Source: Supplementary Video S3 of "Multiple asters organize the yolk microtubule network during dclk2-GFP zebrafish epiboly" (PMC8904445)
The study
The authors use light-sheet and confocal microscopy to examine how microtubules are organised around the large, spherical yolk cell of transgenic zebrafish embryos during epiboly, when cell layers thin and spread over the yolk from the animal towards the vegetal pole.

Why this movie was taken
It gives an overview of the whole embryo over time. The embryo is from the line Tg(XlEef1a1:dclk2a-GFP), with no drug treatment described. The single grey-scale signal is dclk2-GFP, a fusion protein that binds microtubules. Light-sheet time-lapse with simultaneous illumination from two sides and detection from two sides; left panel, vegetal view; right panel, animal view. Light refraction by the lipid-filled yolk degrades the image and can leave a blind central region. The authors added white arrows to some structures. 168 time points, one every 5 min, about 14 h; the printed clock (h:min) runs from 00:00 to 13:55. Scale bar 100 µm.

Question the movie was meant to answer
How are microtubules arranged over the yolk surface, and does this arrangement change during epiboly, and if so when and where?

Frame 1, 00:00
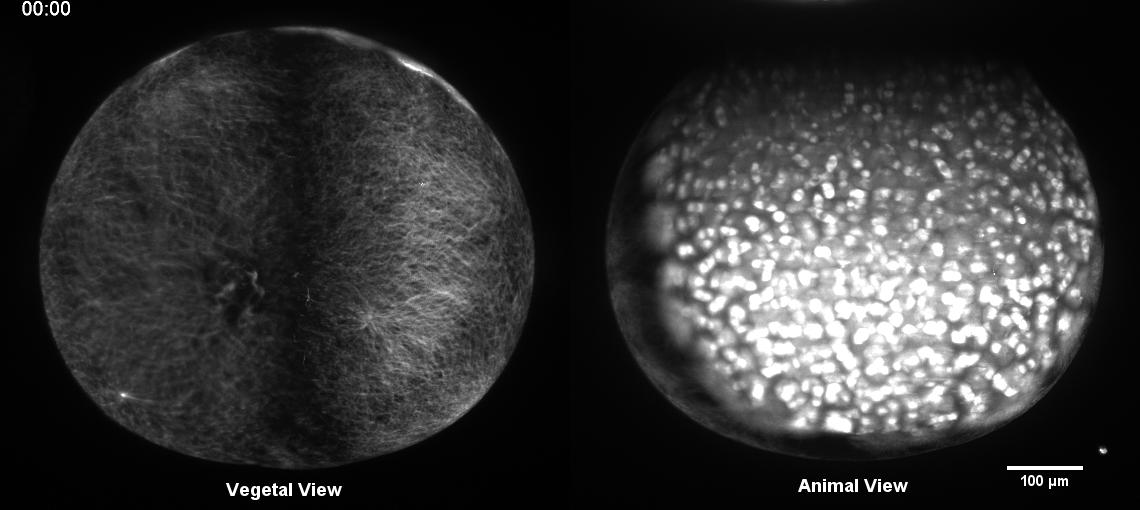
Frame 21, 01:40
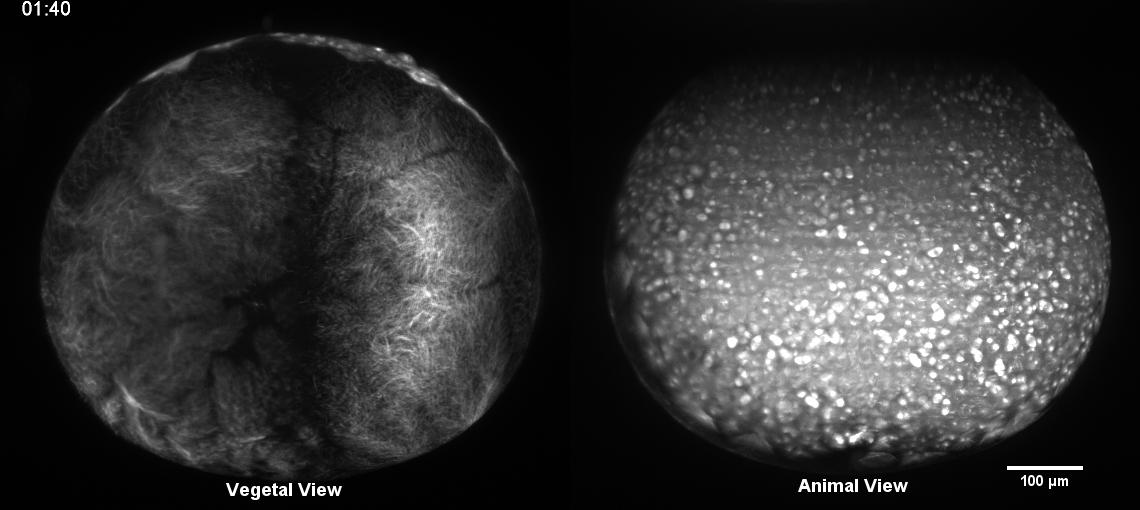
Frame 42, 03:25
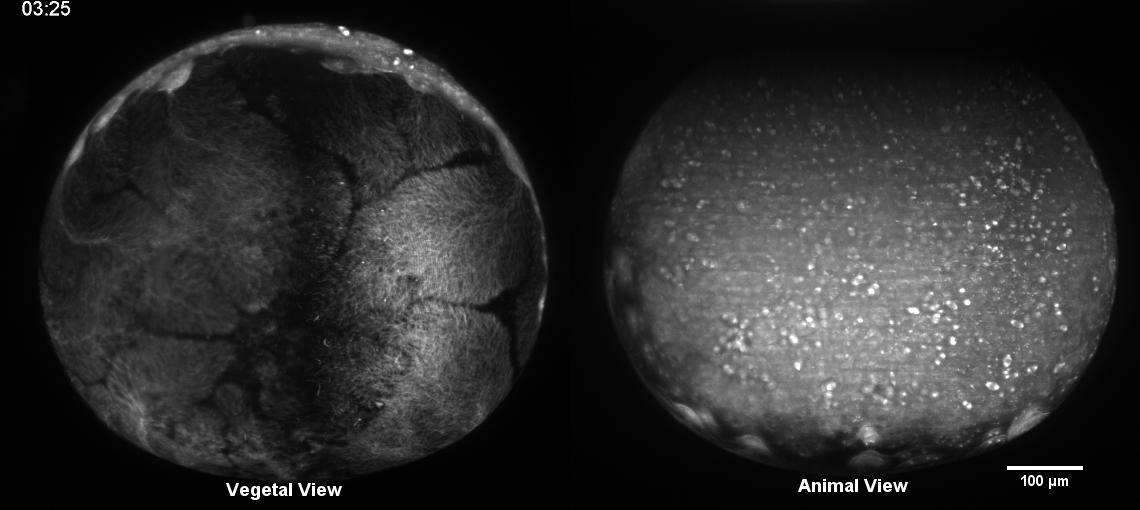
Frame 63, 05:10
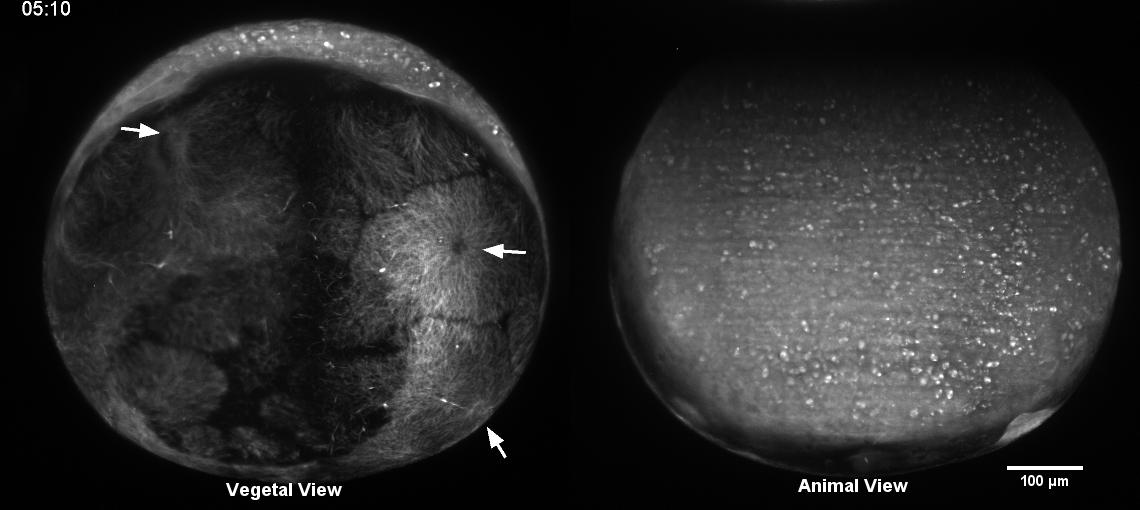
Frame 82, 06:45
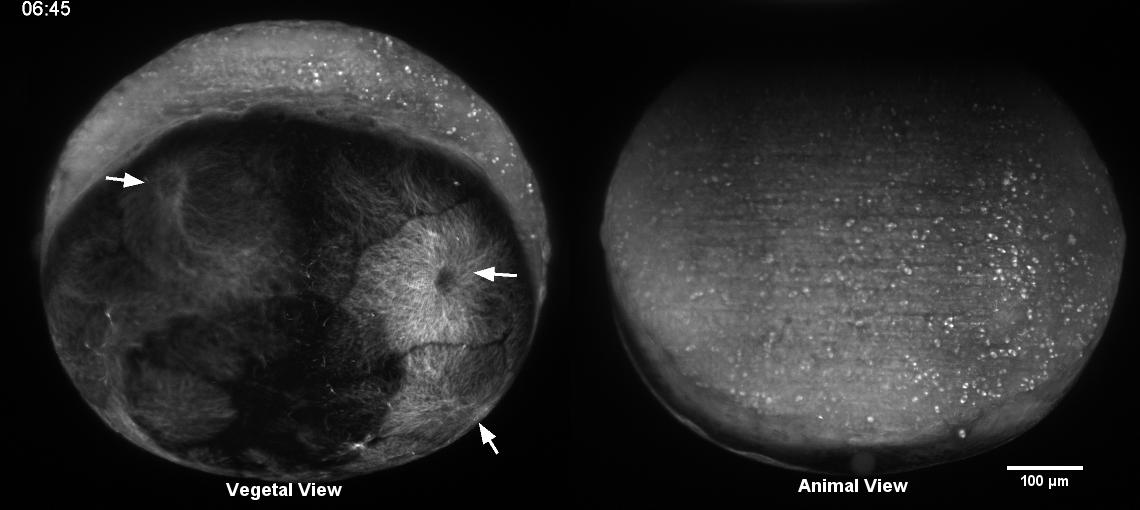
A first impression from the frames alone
The yolk microtubule mesh splits into sharp-edged domains before the blastoderm visibly spreads. Frames: a fairly even mesh at 00:00 becomes swirled patches by about 01:10. Dark branching clefts are clear by 01:40-01:55 and stay between the same domains past 03:25, while obvious margin advance comes only after about 04:00. Established: the yolk array is usually described as animal-vegetal fibres from the syncytial layer plus a mesh, not a tessellation. Inference: the yolk cortex may break into mechanical or microtubule-organising units on its own, by contraction of a filament network or mutual exclusion of growing arrays, without pulling by the cell sheet. Cortical folds and dclk2-driven bundling remain alternatives.

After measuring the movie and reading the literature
Yolk microtubule mesh splits into domains before epiboly
In one filmed zebrafish embryo of this line, the even microtubule mesh on the yolk surface divides into dark-bordered patches about two to three hours before the cell sheet is seen advancing in this view; the source paper already reports this as the first step of forming extra asters, which it links to excess of the microtubule-binding reporter protein.

Three tests needed for a claim about cause could not be run: a wild-type embryo filmed through sphere stage, a membrane or actin label at the clefts, and a cut or contraction test. What follows is seen in one embryo.

The yolk surface changes from an even microtubule mesh to bordered patches. In the first 40 minutes the mesh is continuous apart from the small vegetal dark patch and the fixed blind band; clefts with junctions are clear by 01:40-01:55. All 5 clefts measured deepen by frames 38-43, whereas 7 of 8 control strips do not; the eighth, beside the blind band, also darkens and is unexplained. Onset falls between frames 19 and 30 depending on cleft and rule. The cell sheet at the upper limb stays thin until about frame 56 and then widens. The first reader's order is right for visible advance, with a lag of about 2-3 h, though early movement beyond the limb would be missed. Persistence is only partial: one cleft becomes stepped and vegetal ones widen into dark areas.

The clefts are unlikely to be shadows: a vertical one deepens most, and confocal images of later borders show facing microtubule tips. Bordered domains appear in 2 of 5 other movies, at aster stage; onset is in none.

One domain was followed until a dark-centred radial aster opened in it. The domains are best read as early asters. The paper finds asters in the transgenic line, after dclk2 or DCX mRNA and after Taxol, but in none of 15 stained wild types, with EB3 and gamma-tubulin at their cores. Extending the excess-reporter cause to the domain stage is inference. Self-division without sheet pull is compatible with timing, but mutual exclusion and contractile tearing are not separated; the authors say the microtubules 'seem to repel each other'.

The finding is in the source paper: its text makes compartmentalisation the first of four steps, and Figure 3A-D prints this movie at 00:55, 01:55, 04:45 and 06:30. Microtubule-depleted borders arising from a homogeneous state are also known in frog egg extract, there with foci inside the borders, and bare yolk areas in dachsous mutants. What is left is an onset estimate from one embryo. Interest is low.

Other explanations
1. Contractile tearing of the cortical network without sheet pull: widening clefts fit; no actin, membrane or recoil data; radial order around centres is not predicted by tearing alone. Compatible with excess reporter as upstream cause. About 30%; cannot be excluded.
2. Membrane folds over a continuous mesh: later borders show facing tips in confocal, and documented depressions lie at aster cores. No membrane label at onset. About 5%.
3. Light-sheet shadow: A and B run roughly along the illumination, but the vertical cleft C deepens most, clefts join and move, and confocal shows borders. About 2%.
4. Normal wild-type behaviour: the paper describes wild-type yolk microtubules as uniform and shows no asters in 15 of 15, but domains without asters at sphere stage were not scored. About 10%.
5. Pulling by the cell sheet: visible advance is later, but doming or marginal movement beyond the limb is invisible and the paper dates domains to when epiboly starts. About 5-10%.

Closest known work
PMC8904445 (opened; source, nearest): same event, movie and frames. Left as new: only an onset estimate for 5 clefts and an approximate lag in one embryo.
PMC12516129 (opened by passages): Xenopus egg extract breaks from a homogeneous state into microtubule arrays separated by microtubule-depleted borders. Same: uniform start, depleted borders. Differs: cell-free, foci sit inside the border zones, whereas here the aster followed lies in a domain centre. The same passages recount depleted straight borders midway between egg asters, Aurora B-dependent, closer to mutual exclusion.
PMC12132318 (opened by passages): dachsous mutants have bundled yolk microtubules and bare areas (12.7% versus 0.6% in wild type); gaps alike, but no closed domains with asters in the passages read.
PMC8465277, PMC5207775, PMC3798184: abstract openings only, background.

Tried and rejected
Global dark-ridge density: did not mark the event, pores of the early mesh score as ridges. Sequentially registered windows: drift lost cleft B after about frame 50. Path search on unregistered frames kept, but invalid after about frame 73. Repeat with 5 clefts and 8 controls: 5 of 5 deepen, 1 of 8 controls also falls. Band thickness before about frame 20 invalid. Domain counts not attempted: the blind band hides borders. Duplicate frames rejected; shadow judged unlikely.

